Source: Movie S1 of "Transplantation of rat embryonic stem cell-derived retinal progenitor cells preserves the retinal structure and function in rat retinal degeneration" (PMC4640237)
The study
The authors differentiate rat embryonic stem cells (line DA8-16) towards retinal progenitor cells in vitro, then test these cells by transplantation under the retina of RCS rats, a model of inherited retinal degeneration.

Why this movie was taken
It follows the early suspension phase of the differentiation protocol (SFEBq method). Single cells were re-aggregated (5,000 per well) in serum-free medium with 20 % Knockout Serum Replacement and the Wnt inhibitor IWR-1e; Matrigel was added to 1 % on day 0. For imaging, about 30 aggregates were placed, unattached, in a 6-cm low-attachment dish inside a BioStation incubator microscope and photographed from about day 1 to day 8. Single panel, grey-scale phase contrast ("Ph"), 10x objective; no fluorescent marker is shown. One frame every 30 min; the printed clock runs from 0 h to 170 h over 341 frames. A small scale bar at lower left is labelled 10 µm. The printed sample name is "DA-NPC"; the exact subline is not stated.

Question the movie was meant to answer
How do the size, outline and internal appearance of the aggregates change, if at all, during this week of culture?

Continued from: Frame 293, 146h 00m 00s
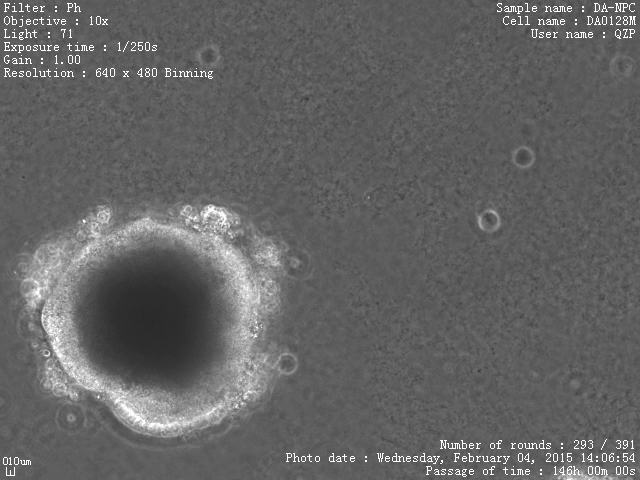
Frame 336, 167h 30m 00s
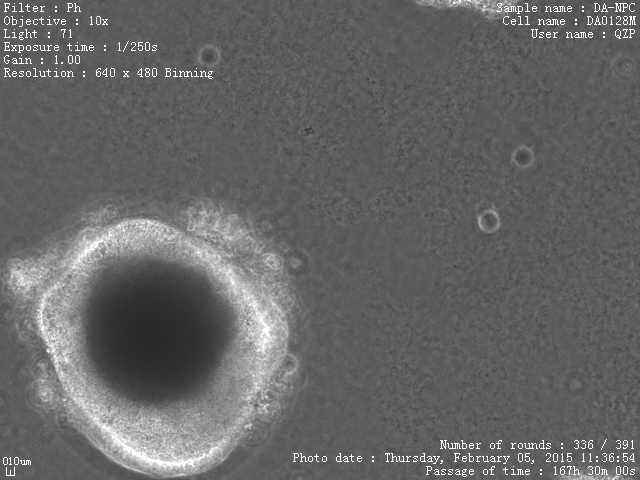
The aggregate is growing clearly now, mainly in its peripheral tissue: its height and width each rise by about 15-17%, while the dark core widens only about 5%. Growth in both directions makes tilt alone unlikely, and proliferation probably contributes, though fluid accumulation or flattening could too. The pale zone between core and lower margin deepens by about half.

The lobes broaden and merge rather than pinching off. The notch shallows from about 153h and is nearly gone by 160h 30m, a smooth bulge emerges on the opposite flank by 157h and then blends into its surroundings, and the faint upper peak becomes a broad dome. This is weaker evidence for discrete optic-vesicle evagination than the notch suggested.

The bright marginal band now follows much of the perimeter, strengthening the case for a cohesive outer epithelium, but edge optics remain possible and no lumen is resolved. The sharper core boundary fits thinner or more translucent tissue surrounding a dense, possibly dying centre. Loose cells remain outside, mostly along the upper margin and flanks.

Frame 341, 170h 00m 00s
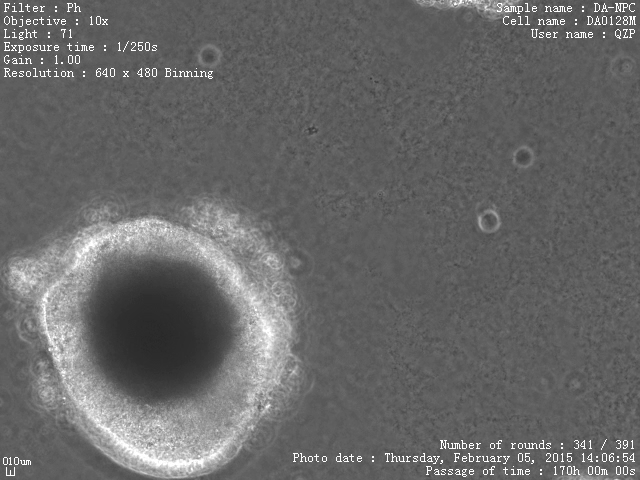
The aggregate mostly holds its enlarged form in these last two and a half hours: its width and the dark core's width stay within about 2%, so growth is too slow to detect here. Its lower pole now reaches the edge of the view, so a small further extension there could be missed. The lower pole shifts slightly toward one side and the opposite flank draws in a little, leaving a sharper shoulder, while the adjoining clump of loose cells stays put. A small roll or local tension change could do this, and it shows again that the coat is only partly coupled to the tissue.

On the flank toward which the tissue shifts, the bright band lies inside a softer, hazier fringe, so there it does not simply mark the outer surface. It could be a curved or overlapping epithelial edge, but apicobasal polarity remains unproven.

Over the week, this aggregate went from a lobed mass of roughly 190 µm to a cohesive body near 300 µm, about 1.6-fold in diameter, with translucent periphery around an opaque core. That fits an organising neuroepithelium, but neural or retinal identity would need markers.

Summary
Dissociated rat embryonic stem cells, aggregated with Matrigel and a Wnt inhibitor, cohered, rounded up and later expanded at the periphery. Cadherin adhesion and cortical tension probably drove the rounding; none of these molecules is visible. At 0 h the aggregates were lobed and evenly granular. The followed aggregate gained about 17% in mean diameter by 28h 30m, most of it in the first 13 h, was nearly smooth by 44h 30m, and absorbed its last large bud by about 51-57h 30m. Its outline then changed by only about 3% until about 112h 30m, while the core darkened and round, probably extruded or dying, cells gathered outside. Two small buds appeared around 130-134 h, then broke into cell clusters after 138 h. Broad lobes formed around 138-145h 30m and largely merged by 160h 30m. By 170 h a translucent periphery with a bright marginal band surrounded an opaque core, compatible with an organising neuroepithelium but not proof of one. In a related mouse SFEBq protocol, a laminin-bounded neuroepithelium forms by day 4 and Rax-positive vesicle-like structures by day 7 [PMC4915947]; the lobes here appear at about day 7, but without markers that is only a match in timing.

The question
The movie answers the question partly: clearly for one aggregate's size and outline, less so for its interior. Between 0 h and 170 h this aggregate grew about 1.6-fold in both width and height, from roughly 190 to 300 µm; the ratio is firm, but the tiny scale bar leaves the absolute sizes uncertain by about 10%. Its outline went from lobed (0 h, 28h 30m) to smooth and round (44h 30m), briefly angular (112h 30m), then enlarged and asymmetric (170 h). Its interior changed from evenly granular to a dark core with a pale periphery. Lumen, layering and retinal identity remain unresolved. The larger aggregate was lost from view around 37 h, so generality is untested.

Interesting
First, the outline stopped growing for days, then expanded mainly in the periphery: from 112h 30m to 170 h the mean diameter rose by about 30%, the opaque core's by only about 10-15%, and the last day was the fastest. This could mark expansion of a proliferating neuroepithelium, or fluid uptake. The pause itself may be only apparent, because thickening in depth would not widen the outline. I am confident of the pattern, not the cause. EdU pulses, live nuclear imaging and sections stained for Pax6, Rx, laminin and ZO-1 would test it.

Second, the core became opaque, widening inside a nearly constant outline before 112 h, and its border became increasingly sharp late on. Poor oxygen supply and death, or simply dense, thick tissue, could explain this; confidence in death is low. Hypoxia probes, cleaved caspase-3 and optical sections after clearing would separate them.

Third, loose cells stayed outside a visible gap, partly moving with the aggregate. A transparent matrix coat may trap cells that the tissue excludes; confidence is moderate for a coat, low for its composition. Laminin staining, viability dyes, lineage markers and Matrigel-free controls would test this.

